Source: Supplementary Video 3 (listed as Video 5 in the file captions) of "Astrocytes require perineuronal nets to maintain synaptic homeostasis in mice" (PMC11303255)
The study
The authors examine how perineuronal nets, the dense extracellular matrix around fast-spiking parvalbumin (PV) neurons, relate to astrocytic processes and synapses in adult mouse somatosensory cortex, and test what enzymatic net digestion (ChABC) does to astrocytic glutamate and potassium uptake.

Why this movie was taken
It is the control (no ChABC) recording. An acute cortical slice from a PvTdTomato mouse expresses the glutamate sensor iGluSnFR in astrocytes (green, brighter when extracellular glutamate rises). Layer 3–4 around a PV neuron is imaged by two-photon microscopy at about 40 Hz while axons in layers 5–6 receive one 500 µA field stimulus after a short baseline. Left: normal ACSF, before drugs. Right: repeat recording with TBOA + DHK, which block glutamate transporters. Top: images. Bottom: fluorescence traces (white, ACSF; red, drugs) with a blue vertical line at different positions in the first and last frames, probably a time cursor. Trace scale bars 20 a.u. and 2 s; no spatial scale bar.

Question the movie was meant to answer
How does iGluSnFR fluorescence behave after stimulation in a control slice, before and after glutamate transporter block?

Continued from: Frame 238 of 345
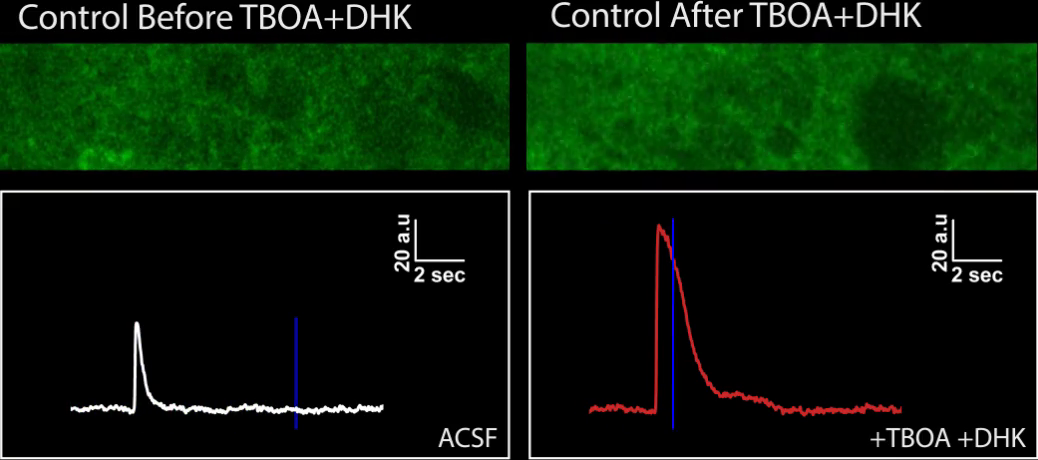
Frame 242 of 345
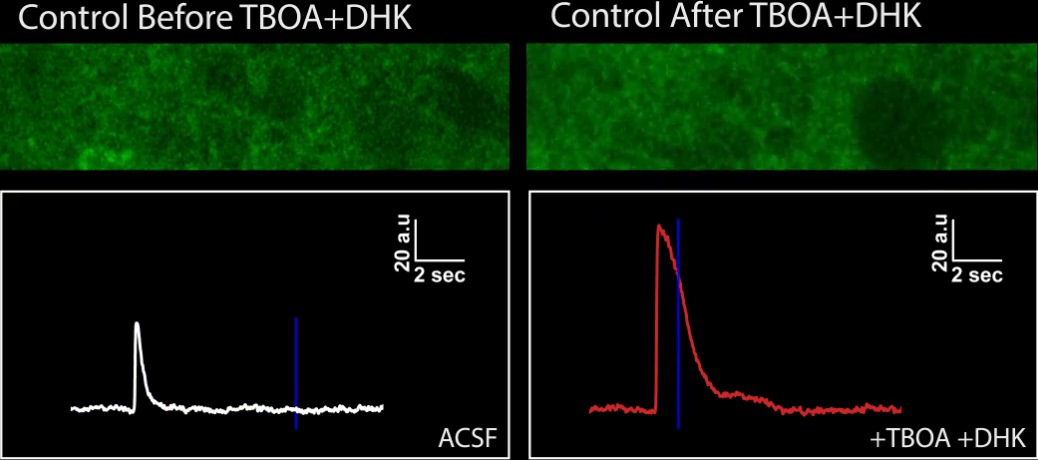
Glutamate keeps falling around the astrocytes of the transporter-blocked slice, at about the quickened pace reached in the previous interval. Over roughly 0.2 s iGluSnFR drops from somewhat under three-fifths to somewhat over a third of its peak gain, dimming through the whole mesh. The smaller rounded profile loses contrast as the astrocytic membrane around it dims, although it stays distinct. No region empties first.

The tissue is now losing the same amount per frame from a smaller remainder, so its proportional loss is still rising. Whatever held the early signal up, late release or sensor saturation, therefore probably had not fully gone when this interval began. In other work, glutamate that lingers when uptake is impaired activates extrasynaptic NMDA receptors, which could have kept local neurons firing through the early shoulder.

About 0.9 s after its peak, this tissue still holds more than a third of its signal, at a time when the ACSF slice was back at baseline. The ACSF recording remains held.

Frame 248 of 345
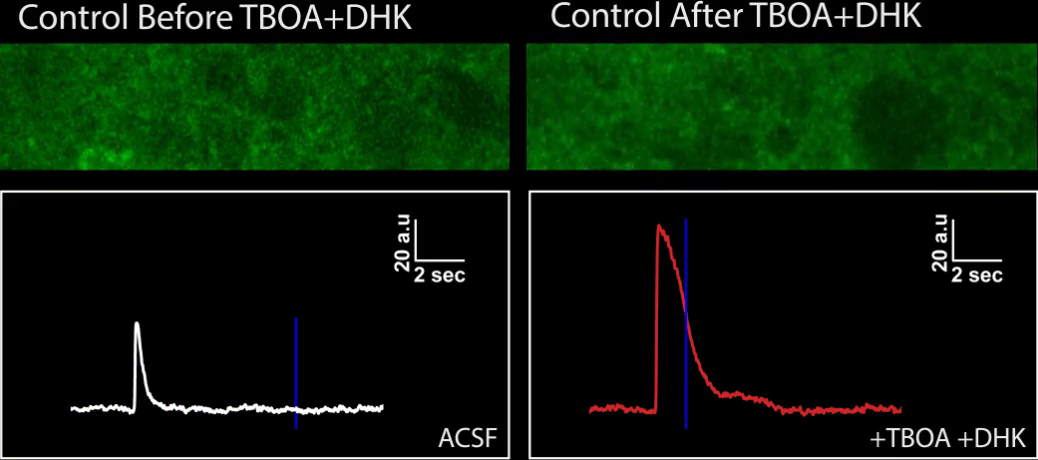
Glutamate around the astrocytes of the transporter-blocked slice is still falling, but less is lost in each frame as less remains. Over roughly 0.3 s iGluSnFR drops from somewhat over a third to about a fifth of its peak gain, dimming through the whole mesh with no region emptying first. This is the slowing expected when removal scales with the glutamate left. The drawn trace is now at its steepest, so it lags the tissue shown above it.

The signal has passed below the level of the ACSF peak, which allows a fairer comparison. From that level the blocked mesh halved in about 0.35 s, against about 0.15 s in ACSF. Clearance therefore still looks two to three times as slow at a signal the sensor also reached in ACSF, so saturation alone is unlikely to explain the prolongation. Lost uptake probably contributes, though lingering release could too.

In barrel cortex, adding TBOA to DHK likewise slowed iGluSnFR decay several-fold, to about 0.4 s after a single stimulus [PMC6451009]. The ACSF recording remains held.

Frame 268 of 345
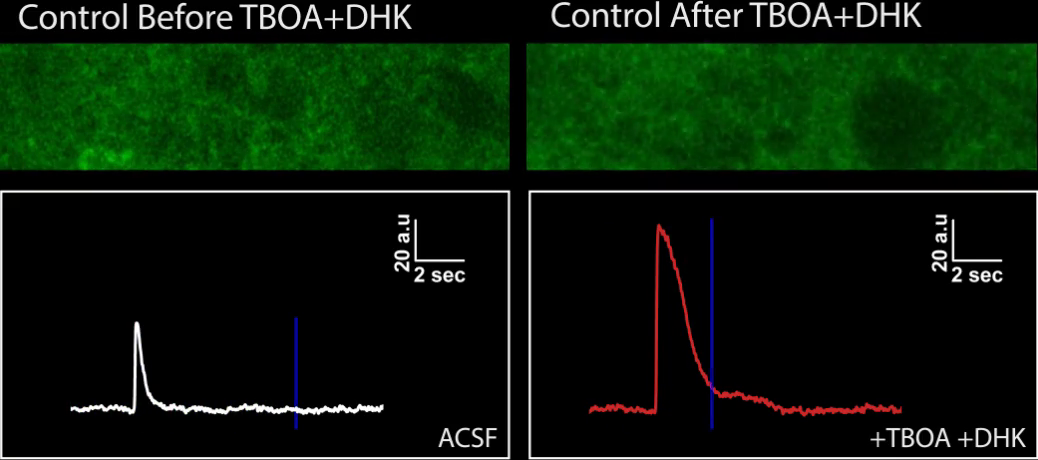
The transporter-blocked slice has stopped clearing glutamate in simple proportion to what remains. In the first 0.3 s of this 1 s interval iGluSnFR falls from about a fifth to about a seventh of its peak gain across the astrocytic mesh. It then holds almost level to about 2.2 s after the crest, while the large soma stays dark. At the earlier halving rate it would by now be only a few per cent of its peak.

If this plateau reports glutamate, something must be resupplying it. Probably some terminals are still releasing, perhaps driven by neurons with lingering NMDA-receptor activity, or glutamate is diffusing back from neighbouring activated tissue. Exit by diffusion and through transporters the drugs leave free would then be roughly matched by this supply. In barrel cortex, a similar drug pair left about half of GLAST unblocked [PMC6451009].

The drawn trace is still falling toward its own low plateau, again later than the images. The ACSF recording remains held.

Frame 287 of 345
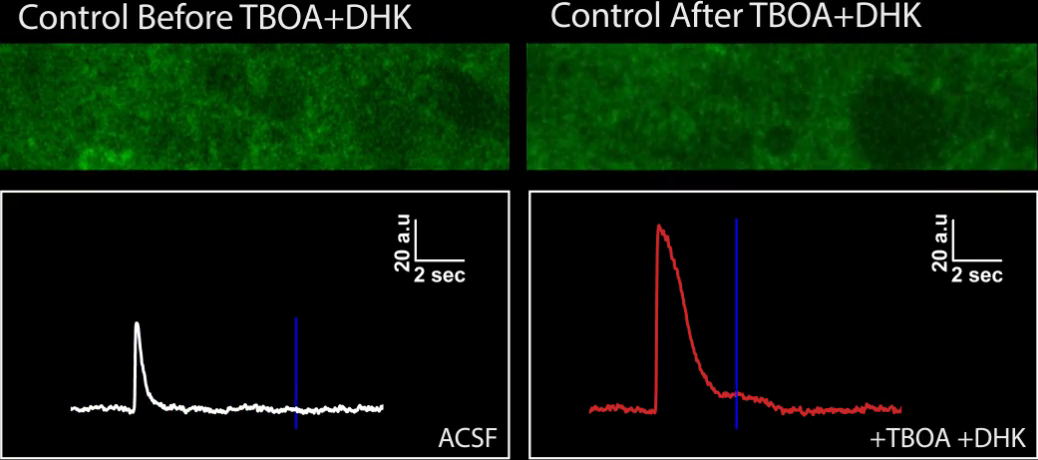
The transporter-blocked slice holds its small residual glutamate signal for a while longer and then begins to lose it. Over about 1 s iGluSnFR averaged across the astrocytic mesh stays near a seventh of its peak gain for the first 0.4 s or so. It then slips to a little under a tenth by about 3.2 s after the crest. The change is too small to pick out by eye against the flicker, and the large soma stays dark.

Whatever was resupplying glutamate during the plateau is probably waning. Late release from a few terminals, or glutamate diffusing back from neighbouring activated tissue, could both have done this. The sensor's own unbinding is far too fast to hold a signal for a second or more [PMC7255799]. The drawn trace reaches its plateau only now, later than the mesh does. Its slight hump is within its ripple, so it is not evidence of a second release. The ACSF recording remains held.

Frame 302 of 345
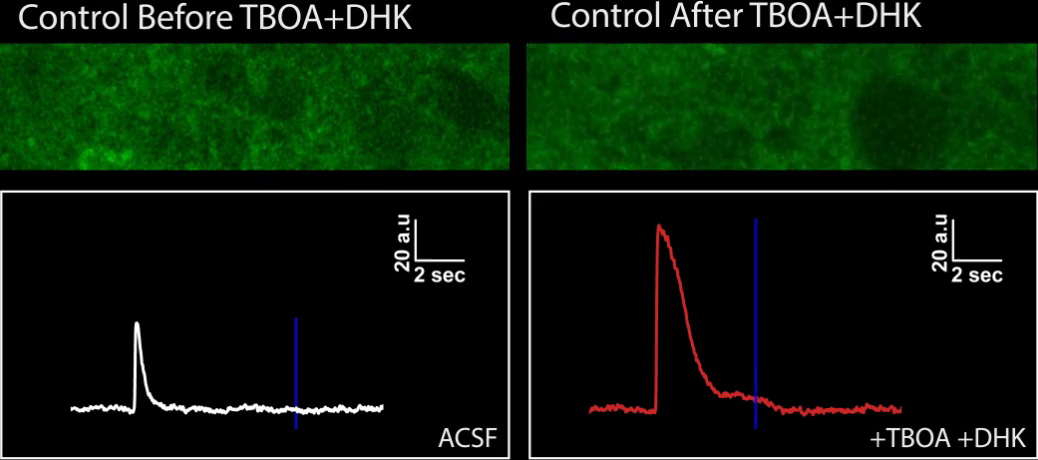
The transporter-blocked slice is losing the small glutamate signal left over from its plateau. Over about 0.8 s iGluSnFR averaged across the astrocytic mesh slopes from a little under a tenth to about a twentieth of its peak gain, reaching about 4 s after the crest. The drawn trace slopes down too, from roughly 7 to 5 a.u. This is too little to see by eye in the mesh, where the sensor flickers around the large dark soma.

At this pace the signal takes roughly 0.8 s to halve, about twice as long as during the main fall. If the tail is glutamate and removal has kept its earlier rate constant, resupply must be waning but still offsetting part of the loss. Late release fading as neuronal firing ends would fit, and so would glutamate arriving from neighbouring tissue as that tissue empties. The signal is small enough that slow baseline drift could account for part of it. The ACSF recording is still held.

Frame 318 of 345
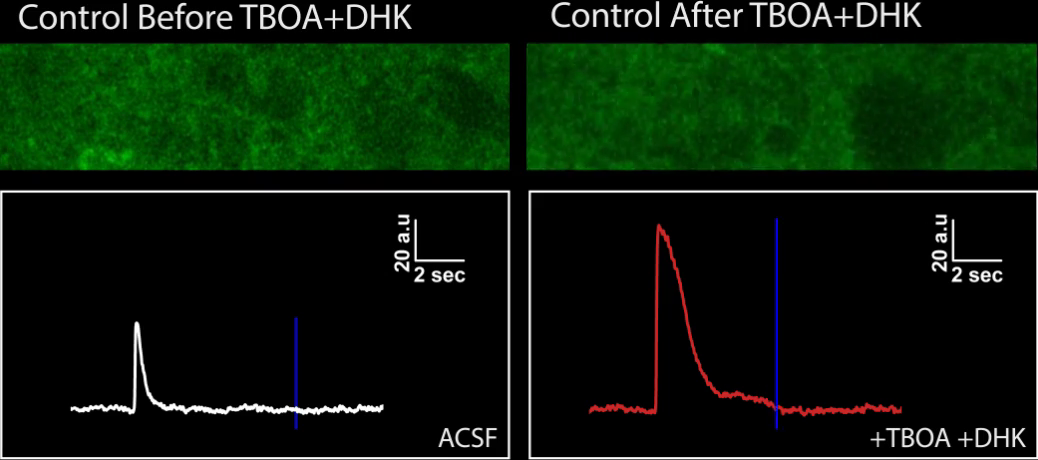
The transporter-blocked slice has now lost nearly all of its stimulus-evoked glutamate signal. Over about 0.9 s iGluSnFR averaged across the astrocytic mesh declines from about a twentieth of its peak gain to within a couple of per cent of rest, about 4.9 s after the crest. The drawn trace falls from roughly 5 a.u. to near its baseline. By eye the mesh shows only flicker, and the large soma keeps its place and outline.

The mesh average slopes down smoothly, whereas the trace drops mostly in the second half of the interval. It is therefore uncertain whether late release stopped abruptly or simply faded. Either way, resupply is now too small to hold glutamate above rest, and diffusion with any unblocked uptake clears what is left. The remaining signal is about the size of the noise, so no reliable rate can be read from it.

The steady outline of the soma gives no support to a focus shift as the cause of the tail. The ACSF recording is still held.

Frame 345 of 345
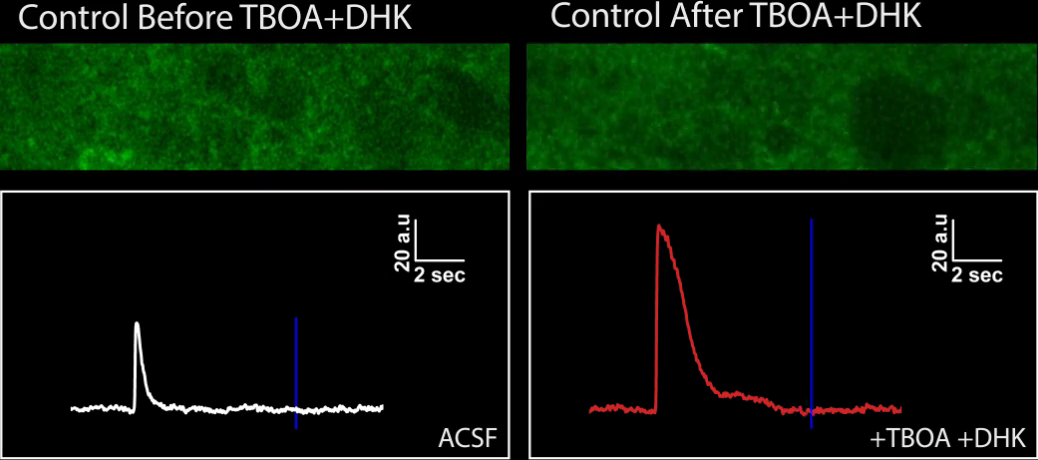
The transporter-blocked slice has returned to rest: its evoked glutamate signal is gone, and removal again matches whatever is being released. Over about 1.4 s iGluSnFR averaged across the astrocytic mesh stays at its pre-stimulus level, ending a trace lower, as the slow downward drift seen before the stimulus would predict. The drawn trace is level too, to about 6.3 s after the crest. There is no sign of further field-wide release, and the large soma has not moved or changed focus.

In this control slice, then, one stimulus gave a glutamate signal lasting about a second with uptake working, but about twice as high and some 5 s long with transporters blocked, most of it gone within 1.5 s and the rest a low tail. Astrocytic uptake therefore probably limits both size and duration, with added release possibly contributing. Full recovery despite block suggests that diffusion and any unblocked uptake suffice, only more slowly.

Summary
Axon terminals release glutamate, and astrocytes lining the neuropil remove it through GLT-1 and GLAST (known from other work). iGluSnFR on the astrocytes reports what remains outside cells. In ACSF, the tissue rested for about 2.7 s. The stimulus then raised glutamate across the whole field without a visible travelling front, to about 40 a.u. on the trace. The mesh lost half of its gain in about 0.15 s (0.24 s on the trace), was near baseline by 0.8 s and stayed there to about 6.4 s after the peak. With TBOA + DHK, the baseline drifted slightly down, so block set off no runaway rise in that window. The stimulus then brightened the mesh within two movie frames, to about twice the ACSF gain (nearly 90 a.u. on the trace). The mesh dimmed slowly at first, then faster, reaching half by about 0.8 s and a fifth by about 1.2–1.3 s. It held near a seventh until about 2.7 s and faded to rest by roughly 5 s. The drawn trace falls later, reaching half at 1.1 s. Diffusion and any unblocked uptake probably completed the clearance.

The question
The movie answers this clearly for the one pair of recordings shown. After one stimulus, iGluSnFR rises quickly and briefly in ACSF (before frame 87); with transporters blocked it rises about twice as high and lasts several times longer (frames 224–228 for the rise and peak, 234–318 for the decay), yet recovers (345). Images and traces agree on this, but in both recordings the images dim sooner than the trace under the cursor. Exact decay times are therefore uncertain, and the comparison between conditions is safer. The cause is only partly answered: lost uptake is the likeliest explanation, and in barrel cortex the same kind of drug pair slowed iGluSnFR decay several-fold [PMC6451009], but extra release could add to it. The two fields largely overlap, with a small shift and probably a different depth. There are no replicates, and resting glutamate cannot be compared. The movie does not test net digestion.

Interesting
First, the blocked slice declined slowly for the first few tenths of a second before steepening, in images and trace alike. Recruited neurons may have kept releasing glutamate, or iGluSnFR may have neared saturation. The shape is clear, its cause uncertain. Glutamate-receptor blockers, weaker stimuli and a lower-affinity sensor would separate these.

Second, a small signal plateaued, from about 1.4 to 2.7 s after the peak in the mesh and somewhat later in the trace, and then faded. Late release, perhaps sustained by NMDA receptors, or glutamate returning from neighbouring tissue could explain it. The plateau is well above the noise, but confidence in its cause is low. Repeated trials, NMDA-receptor block and simultaneous neuronal recording would test it.

Third, clearance was only about two to three times as slow with block at a signal both conditions reached. Diffusion or residual transport may therefore remove much glutamate; a similar drug pair left about half of GLAST unblocked [PMC6451009]. Alternatively, buffering of glutamate by the sensor [PMC7255799] or network release may stretch the ACSF decay and hide faster uptake. Confidence is moderate for the ratio, low for the cause. Higher drug doses, astrocytic transporter currents and lower sensor expression would help.

